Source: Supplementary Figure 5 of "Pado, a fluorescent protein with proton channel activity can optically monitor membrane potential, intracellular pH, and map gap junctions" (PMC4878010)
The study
The authors build and test Pado, a genetically encoded voltage indicator. It joins the voltage-sensing domain of a putative voltage-gated proton channel from the Chinese liver fluke to a pH-sensitive green fluorescent protein, super ecliptic pHluorin A227D, which is brighter at higher pH. It is expressed in HEK 293 cells, with some of the protein inside the cell, and cells are held at −70 mV by whole-cell patch clamp.

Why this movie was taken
To look at the fluorescence across the imaged field during voltage clamp. The square is the camera image in false colour; the bar on top runs from blue (low) to red (high), probably change in fluorescence, but units are not given. The lower trace, with a moving red marker for the current time, appears to be the voltage command (a small downward step, a long ramp up, a return); this is inferred from its shape. The trace bar is 1000 ms. The paper's camera ran at 1,000 frames per second with a 60× lens; no spatial scale is given. The exact construct and number of cells are not stated.

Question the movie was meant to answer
Does fluorescence change during the voltage protocol, and if so where and when?

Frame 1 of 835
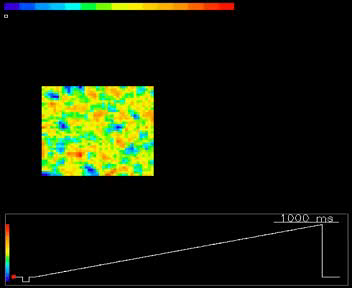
The system is HEK 293 cells that make Pado, a voltage-sensing domain from a liver fluke proton channel fused to super ecliptic pHluorin A227D. In related domains, depolarization drives the positively charged S4 helix outward, and in ArcLight-type indicators this movement alters the fluorescence of the attached pHluorin, usually dimming it. Pado's domain comes from a putative proton channel, so if it still conducts, depolarization could also let protons leave the cell. The cytoplasm would then become more alkaline and the pHluorin brighter, including on protein held inside the cell. The slow ramp of several seconds tests at what voltage either response begins, while the small downward step beforehand tests hyperpolarization. The protocol's return then shows how fast the signal recovers. If the patched cell is connected to neighbours by gap junctions, a response might also spread beyond it.

At this moment the patched cell should be resting at −70 mV, with the voltage sensors probably mostly down and any proton pathway closed, since the marker sits before the first step. The scattered patches of higher and lower signal trace no cell outline or membrane. They are most likely noise around a baseline, so they say nothing yet about where Pado is or which cell is clamped.

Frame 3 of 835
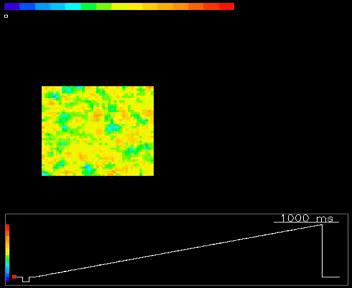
The clamped cell is still at its holding potential, before the downward step, and the frames show no Pado response. Over roughly 12 ms by the trace scale, the weakest and strongest patches both moved toward the middle of the range across the whole field. With the command flat, neither S4 movement nor a proton flux has a reason to begin. A real pH rise would also be expected to brighten Pado in the expressing cell, rather than pull high and low spots together everywhere. The likelier cause is noise settling, perhaps as temporal smoothing of the recording takes hold.

Several low patches stay in the same places but grow weaker, so the pattern carries over between frames. They could be dim areas with little Pado, where relative changes are noisiest, but they still outline no cell. A voltage response will have to exceed this flicker and follow the command.

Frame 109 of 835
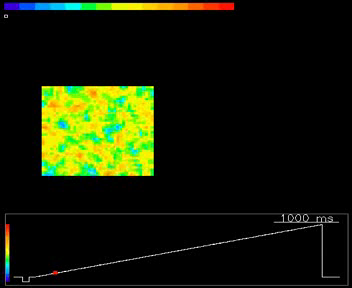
The clamped cell has passed through the hyperpolarizing step, about 110 ms long, and begun the slow depolarization without a Pado response that rises above the flicker. The ramp is now roughly 300 ms old and only about 8% of the way up, so the cell has been depolarized by about as much as it was hyperpolarized during the step. Neither shift clearly raises or lowers the signal across any cell-shaped region.

The silent step fits S4 helices that are already mostly down at −70 mV and have little further to move, although a small response could be hidden in the noise. The silent early ramp fits a sensor still below its activation range. Other voltage-gated proton channels open only with stronger depolarization; Hv1 with equal pH on both sides starts at about +10 to +30 mV (PMC7718894), so little alkalinization is expected yet. Low patches, and a high spot right of centre, stay near the same places before, during and after the step. Such a fixed pattern follows the specimen or the display's reference image and not the command, so it does not report voltage.

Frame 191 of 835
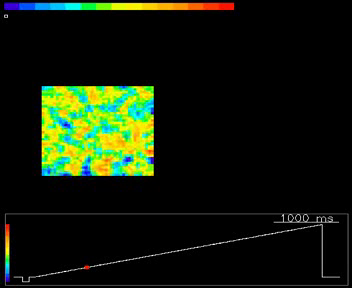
Pado in the clamped cell may be starting to dim very faintly, about 780 ms into the ramp and roughly 18% of the way up, when the cell is depolarized by about twice the size of the earlier downward step. No single frame shows it, but averaged over the last 200 ms or so a cell-sized area right of centre sits about 4% of the display range below its level before the ramp, while the field to its left has fallen by less than 1%. A few S4 helices moving outward would do this at the foot of their activation range, and slow photobleaching of Pado would look the same.

The sudden strengthening of low and high patches across the field in the current frame is something else. S4 movement or proton efflux should shift the expressing cell mainly one way while the voltage rises smoothly, so a change in noise or video processing is more likely, and probably also explains the opposite change at the start. There is no brightening. Other proton channels open only where the pH gradient and voltage favour proton efflux (PMC7718894), so if Pado conducts and keeps that property, the cell is probably still below that threshold.

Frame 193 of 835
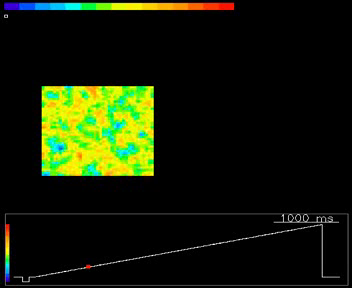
The clamped cell is still near the foot of the depolarizing ramp, and Pado shows no new response here. Over about 12 ms the command rises by only about 0.3% of the ramp, yet the strong low and high patches of the previous frame fade together across the field. A rising voltage gives S4 helices no reason to reverse a shift they have just made. Alkalinization of the cytoplasm by proton efflux should build up while the driving force grows, and should not pull high spots down as low ones recover. This quick reversal strengthens the reading of the previous burst as noise or video processing.

The pattern has largely returned to the one present before the burst, which therefore covered a fixed background for a moment without changing it. Its low places may hold little Pado, or may be noise left by the reference image from which change is calculated; in neither case do they report voltage. The faint dimming right of centre is too small to judge from one frame.

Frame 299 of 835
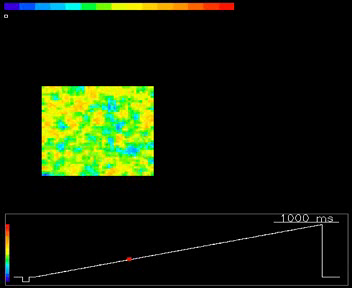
Pado in a cell-sized area right of centre is now dimming gently, as the clamped cell reaches about a third of the ramp, roughly four times the size of the downward step. Single frames still flicker, but averaged over these 630 ms or so the area falls steadily to about 8% of the display range below its level before the ramp, while the field to its left stays within 2%. A small area beyond the lower-left corner falls by a similar amount, so it may belong to the same cell or to one that is electrically coupled to it.

S4 helices beginning to move outward and dim the attached pHluorin fit this local decline. Photobleaching is the main rival, since it too would be confined to cells that express Pado; voltage-driven dimming should speed up as the ramp climbs. No cell-shaped area brightens, so any proton efflux is still too small to alkalinize the cytoplasm detectably. The scattered low patches outside these areas keep their places and do not follow the command.

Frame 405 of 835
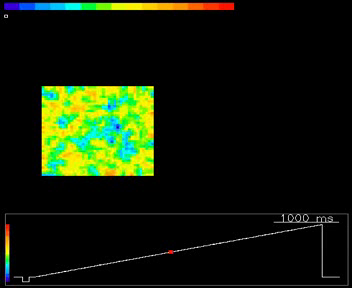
Pado dims further as the clamped cell reaches nearly half of the ramp, about six times the size of the downward step, and the dimming is beginning to steepen. Over these 640 ms or so the averaged signal right of centre falls without a break to about 12% of the display range below its starting level, faster than before. Separate low patches join into a loose cluster with deeper spots, while the field to the left stays near its earlier level. The cluster still has ragged edges and traces no clear cell outline. The small lower-left area darkens alongside it.

If low display values mean dimmer fluorescence, the direction fits S4 helices moving outward and altering the attached pHluorin. It argues against proton efflux dominating, since alkalinization should brighten Pado. Photobleaching could also produce a slow local decline, but the steepening fits it less well and, unlike S4 movement, it should not reverse when the voltage returns.

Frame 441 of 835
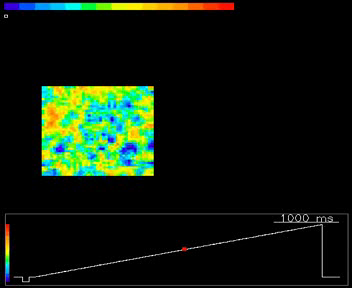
Pado's dimming deepens as the clamped cell passes the middle of the ramp, about 6.5 times the size of the downward step. Over these 200 ms or so individual patches right of centre fade and recover, but the area as a whole keeps falling, to about 16% of the display range below its starting level just before the current frame. That persistence fits S4 helices in an expressing cell spending more time outward, with slow depolarization recruiting more of them. The small lower-left area keeps darkening too. There is still no sign of the brightening expected if proton efflux were alkalinizing the cytoplasm.

The sudden scatter of much deeper spots in the current frame should not be read as sensors switching together. High spots strengthen too, and the command rises only smoothly. The burst resembles the one 250 frames earlier, which quickly faded, so a periodic video-encoding refresh is likely. Photobleaching may still contribute to the slow decline.

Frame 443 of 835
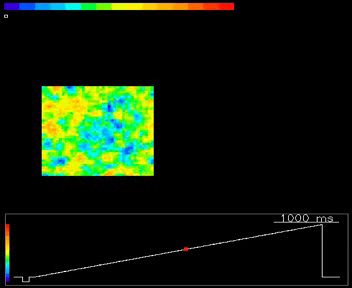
Pado's dimming outlasts the burst, which supports the view that sensors in an expressing cell are responding to depolarization. Over about 12 ms the command rises only about 0.3% of the ramp, and most of the scattered deep spots weaken or vanish. That is too little voltage change to explain such a shift, so the burst was probably noise or video processing, as before. What remains is a broader, more continuous low area from the middle of the field toward the right, with higher signal mostly around it, especially to the left.

This fits S4 helices that had already moved outward during the slow depolarization, rather than a new response in these milliseconds. The area still has ragged edges and outlines no definite cell. The separate low spot at lower left also survives the burst. It has darkened in step with the main area since early in the ramp, so it is probably a second responding place and not noise: a lobe of the same cell, or a neighbour coupled through gap junctions. Wild-type HEK 293 cells make connexins 43 and 45 (PMC11346430), so coupling is possible. Photobleaching may still contribute.

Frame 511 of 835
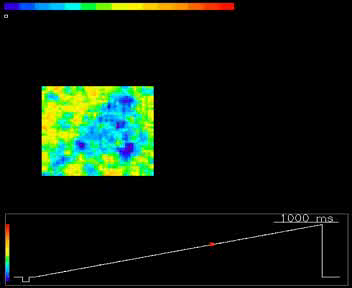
Pado is now dimming convincingly in what is probably the clamped cell, as depolarization reaches about 60% of the ramp, over seven times the size of the downward step. Over these 400 ms the low area deepens without a lasting pause, to about a quarter of the display range below its starting level, and fills in to a roughly triangular, cell-like region. Most of the field to its left stays near its earlier level. The exception is the small lower-left area, which darkens together with the main region and probably feels the same voltage.

The voltage rises evenly but the dimming speeds up, as expected if S4 helices are entering the steeper part of their activation range. Steady photobleaching would not accelerate like this, and proton efflux should brighten Pado, so neither seems dominant. The deepest spots lie mostly near the region's margins, perhaps where plasma membrane is seen edge-on and less intracellular Pado dilutes the response. Dim, noisy edges could look similar, and the border is still ragged.

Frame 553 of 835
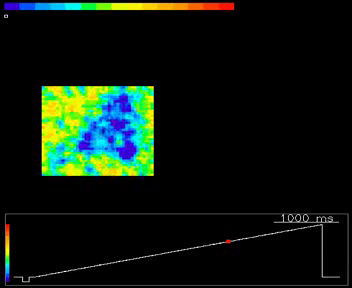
The clamped cell's Pado keeps dimming as depolarization reaches about two-thirds of the ramp, roughly eight times the size of the downward step. More S4 helices are probably moving outward in the steep part of their activation range. Over these 250 ms or so the same triangular region deepens steadily, most at its lower corners and upper tip, while the field to its left hardly changes, so this is a local response and not a whole-field drift.

A low line appears for a time along the cell's upper-left edge, as edge-on plasma membrane would give, but deep spots also lie well inside the region. A small higher area between the lower corners stood above its surroundings even before the ramp and has fallen nearly as much as they have, so it is mainly a fixed offset and says little about intracellular Pado.

The lower-left area reaches its deepest around 64% of the ramp and then stops deepening, although the main region goes on. It has responded to the voltage like the main cell, so an opposing process may now be starting there first. No area yet brightens above its starting level.

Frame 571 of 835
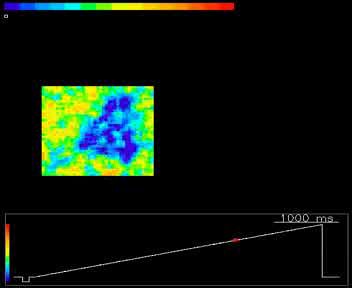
The clamped cell's Pado dims a little further at about 70% of the ramp, with the command now between eight and nine times the size of the downward step. Over these 100 ms or so the command rises only about 2% of the ramp, yet the triangular cell area loses about another 3% of the display range, so S4 helices are probably still being recruited. Individual parts of the interior vary too much between moments to rank them.

The lower-right corner stays deepest throughout, and a growing share of the cell, more than a quarter of its area, lies at the bottom of the display range, so further dimming there could be hidden. The small higher spot beside that corner keeps the offset it had before the ramp and is not evidence of a compact store of intracellular Pado.

The lower-left area no longer deepens with the rising voltage and averages slightly above its lowest level. Having earlier dimmed with the main cell, it may be where alkalinization by proton efflux first begins to oppose the S4-linked dimming, although the change is still within the flicker. The main cell shows no such reversal.

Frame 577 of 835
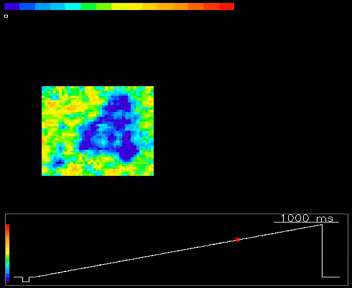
The clamped cell's Pado stays deeply dimmed, with no further step that can be tied to voltage. Over about 36 ms the command rises by less than 1% of the ramp, so few additional S4 helices should move outward. The cell region nevertheless looks fuller and sharper almost at once, then holds its shape. A jump that abrupt is more likely noise or video refresh than new sensor movement.

The upper tip, upper-left edge and both lower corners stay strongly dimmed, while the interior varies from moment to moment and now looks less affected in its lower part. This partial rim supports edge-on plasma membrane carrying the voltage response, with intracellular Pado probably diluting it inside. The weaker right edge keeps that tentative. The lower-left area looks deeper again in this frame, but only within its flicker; on average it has stopped following the rising voltage.

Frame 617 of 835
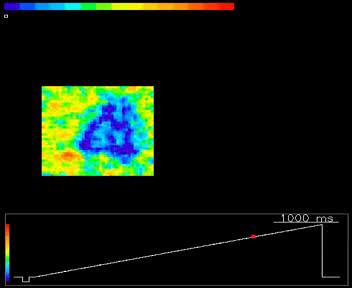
The clamped cell's Pado passes its deepest dimming at a little over 70% of the ramp and begins to recover in places, although the voltage keeps rising to more than nine times the size of the downward step. Over these 250 ms or so the upper tip regains about a tenth of the display range, and both lower corners start to rise slightly, while the right-centre part dims a little more. S4 helices should not move back inward during further depolarization, so a second process is probably adding brightness; proton efflux making the cytoplasm alkaline is the leading candidate. The display floor still hides part of the cell.

The strongest dimming traces more of the cell's edge, including the right side, which supports edge-on plasma membrane as the source of the voltage response.

The lower-left area changes most. It climbs from well below its starting level to above it by about 75% of the ramp. The bright patch lies almost entirely within the place that dimmed earlier, so the same structure first followed the voltage and then reversed, ahead of the main cell. It could be a thin lobe of this cell or a coupled neighbour.

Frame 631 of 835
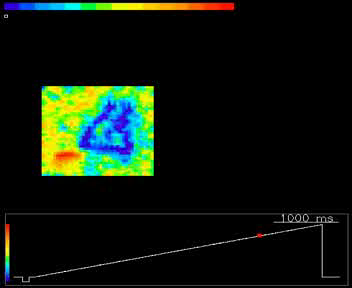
The lower-left area brightens quickly while the clamped cell's Pado, still dimmed along its edge at nearly 80% of the ramp, slowly loses its dimming. Over these 90 ms or so the command rises only about 2% of the ramp, so few S4 helices should move. The lower-left area nevertheless gains about 15% of the display range and widens, and the main cell rises by about 3%, most at its upper tip and lower-right corner.

Alkalinization by proton efflux could brighten Pado first at lower left, in a thin part of this cell or in a neighbour joined by gap junctions. No cell outline shows there. A bright structure drifting in is less likely, because this place dimmed with the ramp before it brightened, but a shift of focus remains possible.

Inside the cell, less-affected spots become more evident within a persistent dim rim. Pado deep in the cell that brightens as pH rises would offset the S4-linked dimming there, while edge-on membrane keeps more of it. When voltage returns, S4-linked dimming should reverse quickly, whereas alkalinization should outlast it.

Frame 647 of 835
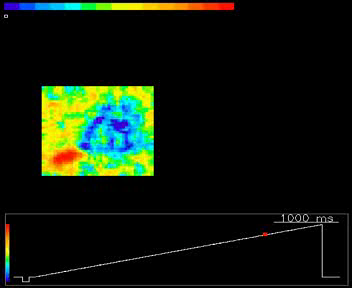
The clamped cell's Pado goes on losing its dimming at about 80% of the ramp, faster than before, even though the voltage still rises. Over these 90 ms or so the cell regains about 6% of the display range, most at the upper tip and the lower-right corner, while the left edge, lower edge and right-centre part stay strongly dimmed. More depolarization should not send S4 helices back inward. Something must oppose them, most simply proton efflux making the cytoplasm alkaline and brightening the pHluorin. In recordings from another proton channel, large currents can deplete protons near the membrane and change pH there (PMC7718894). No current or independent pH reading is shown here, so a leak or shape change is not excluded.

The area outside the lower-left corner brightens steadily, widens and reaches the top of the display range. Such gradual growth fits accumulating alkalinization better than fast sensor movement. It still shows no cell outline, but because it dimmed with the ramp before reversing, it probably shares the clamped cell's voltage. If pH is responsible, the brightness should fade slowly after the voltage returns.

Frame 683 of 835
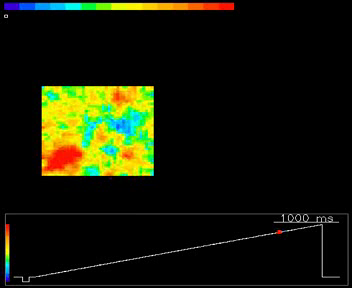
The clamped cell's Pado loses most of its dimming while depolarization continues. Over these 220 ms or so the command climbs only about 5% of the ramp, to about 85%, yet the dim region breaks up step by step. Parts of the left edge, the right-centre area and a spot on the lower edge stay dim longest, while an interior spot and areas near the upper tip and lower-right corner rise above their surroundings and past their starting level.

S4 helices moving back inward would not explain brightening beyond baseline. The likelier cause is proton efflux making the cytoplasm alkaline, which probably brightens intracellular Pado first and masks the S4-linked dimming at the membrane. The bright area outside the lower-left corner grows early, then stays at the display ceiling with a compact, sharper border. Because it first dimmed with the ramp and then reversed ahead of the main cell, it is probably a lobe of this cell or a coupled neighbour. A failing seal or cell movement remains possible, and the voltage's return should help separate these.

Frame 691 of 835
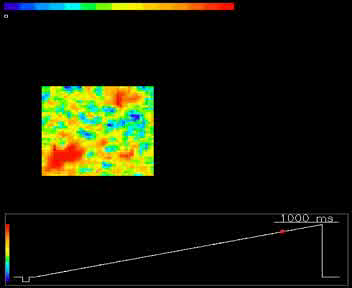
The clamped cell's Pado now shows opposing signals side by side, with brightening at a few fixed sites and dimming surviving in broken patches between them. Over these 50 ms or so the command rises only about 1% of the ramp, to roughly 86%, so few extra S4 helices should move. The high area near the upper tip strengthens slightly, the smaller one near the lower-right corner persists, and the large area outside the lower-left corner stays at the display ceiling without shifting.

This patchiness could still fit a shared rise in cytoplasmic pH from proton efflux: if the map shows absolute change, sites holding most intracellular Pado would brighten most, while S4-linked dimming remains visible elsewhere. Steady positions make drift less likely, though not a focus change or a failing seal.

The sudden deep spots across the field are not renewed dimming. Similar bursts came 250 and 500 frames earlier, so a periodic video refresh is now the stronger explanation.

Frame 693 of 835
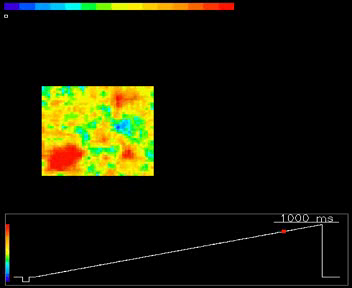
The clamped cell's Pado keeps the same mixed state, brightened at some sites and still dimmed at others, now that the burst has passed. Over about 12 ms the command rises only about 0.3% of the ramp, too little for S4 helices to reset, yet most scattered deep spots vanish. This third burst at a 250-frame spacing, like the others, fades at once, so video refresh is the best reading, and some of the broken dim patches in the last note belonged to it.

Dimming survives along parts of the cell's left and lower edges, around a slightly raised interior. That fits S4 helices still held outward at the membrane while alkalinization by proton efflux brightens intracellular Pado. The deepest dim area, right of centre, is a broad patch and not a thin rim, so edge-on membrane cannot explain it all. The high areas at the upper tip, lower-right corner and outside the lower-left corner persist. The last is at the display ceiling, so further brightening there would be hidden.

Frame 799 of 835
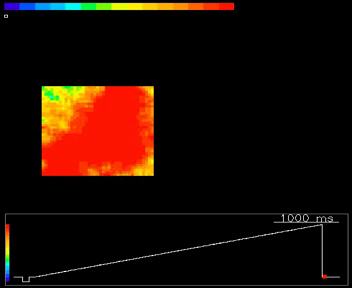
The clamped cell's Pado brightens from isolated sites to almost the whole cell, gradually as the ramp finishes and then in a jump when the voltage returns. Over the last 590 ms or so of depolarization, the sites at the upper tip, interior and lower-right corner grow and join with the lower-left area; the right-centre part crosses its starting level last. This gradual build-up fits proton efflux steadily making the cytoplasm alkaline.

Where the display is not saturated, the cell's margins jump by about 8% of the display range within roughly 12 ms of the return, then hardly change over the next 35 ms. By then the high signal also fills the right side and lower edge, and its upper-left border has moved outward. S4 helices dropping back inward would remove their dimming this quickly and unmask the pH signal, as predicted, while alkalinization persists because proton recovery is slower. The tight link to the command weakens drift, focus change and photobleaching as explanations, and the far upper-left corner stays near baseline.

A scatter of low spots midway lasts one moment and looks like another video burst. The lower-left area now looks continuous with this cell, though a coupled neighbour remains possible. The display ceiling hides peak size and any jump in the cell's centre.

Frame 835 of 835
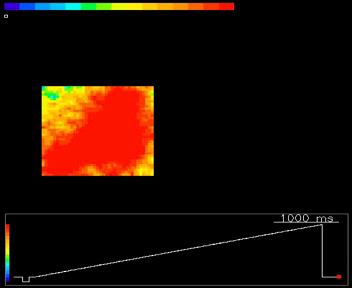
The clamped cell's Pado stays bright for about 260 ms after the voltage has returned to its holding level, with only the start of a recovery. S4 helices should no longer be held outward there, so their position alone is unlikely to sustain this signal. A cytoplasm left alkaline by proton efflux fits better: closing the proton pathway stops further loss, but metabolism, transporters and exchange with the pipette solution probably need longer to restore protons.

Over the last 220 ms or so, most of the cell and the connected lower-left area remain at the display ceiling. The unsaturated margins fade slowly and steadily, losing about 7% of their rise, and the bright area pulls in slightly. This is the direction expected of a recovering pH and far slower than the jump at the return, but photobleaching could produce such a small decline, and recovery in the cell's centre could be hidden by the ceiling.

The persistence argues against a purely voltage-locked signal, but a lasting leak or change in cell shape or focus remains possible. A coupled neighbour at lower left is also unresolved.

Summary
Pado's voltage-sensing domain probably dims its attached pHluorin when depolarization moves S4 outward; the related indicator ArcLight loses 30–40% of its fluorescence for a 100 mV depolarization (PMC4242678). If the domain also conducts protons, their efflux would make the cytoplasm alkaline and brighten the pHluorin. By the trace scale, the clamped HEK 293 cell shows no clear response to the brief downward step (about 0.15–0.25 s). Averaged over the cell, dimming is detectable from about 1 s, is clear of the background by 1.8 s, accelerates, and forms a convincing, cell-like dim region by about 3.1 s, around 60% of the ramp. It is deepest at about 3.5 s (just over 70%). An area beyond the lower-left corner dims alongside, stops deepening at about 3.2 s and rises above its starting level by 3.6 s. The main cell recovers from about 3.6 s, although voltage still rises, and its average passes its starting level at about 4.1 s. At the return, about 4.75 s, unsaturated margins jump brighter within roughly 12 ms, then fade only slightly to the end at 5.0 s. This sequence fits fast S4-linked dimming overtaken by slower, lasting alkalinization, but pH and current were not shown.

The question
Fluorescence does change, and the movie answers where and when fairly clearly, though only partly in size and cause. Frame 1 shows baseline noise. By frame 299 the cell area is about 8% of the display range below its start, against under 2% for the field to its left, though single frames hardly show it. Frame 553 shows dimming confined to a roughly triangular cell region and the lower-left area. Frame 647 shows dimming along parts of the edge together with brightening at lower left. Frames 683 and 799 show the reversal during the late ramp and the brightening at the voltage's return, and frame 835 shows it persisting. The far upper-left background stays near baseline. Both display limits hide peak size, only the start of a recovery is captured, and frames 1, 191, 441, 691 and 731 carry probable video artefacts. Many small patches are a fixed pattern present before the step.

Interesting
1. The lower-left area dims with the main cell, then brightens about half a second before it. The shared dimming suggests a shared voltage: a thin lobe that alkalinizes quickly because it has much membrane for its volume, or a neighbour coupled by gap junctions, which HEK 293 connexins would allow (PMC11346430). A passive, weakly coupled follower would more simply reverse later, and the movie does not show which part holds the pipette. Confidence that it responds to the command is fairly high, and about its identity low. A membrane dye, a separate pH dye and a gap-junction blocker could distinguish these.

2. Dimming turns to brightening while voltage still rises, and brightness jumps again when the voltage returns. Two processes of opposite sign explain both: S4-linked dimming is removed at once, exposing a slower signal that persists. In Hv1, too, S4 moves at voltages below those that open the channel (PMC7718894). Confidence is fairly high for two processes and lower for proton efflux, since a leak, shape change or focus shift could contribute. Simultaneous current recording, zinc block, stronger pipette pH buffering and a pH-insensitive fluorescent protein would test it.

3. Dimming becomes slightly stronger near the cell's edge than deep inside, and the contrast grows as the interior recovers first, perhaps because intracellular Pado escapes the clamp but senses pH. The most obvious interior bright spot does not count, since it was already there before the ramp. Confidence is low to moderate. Resting-fluorescence images, or a version that reaches the membrane better, would help.

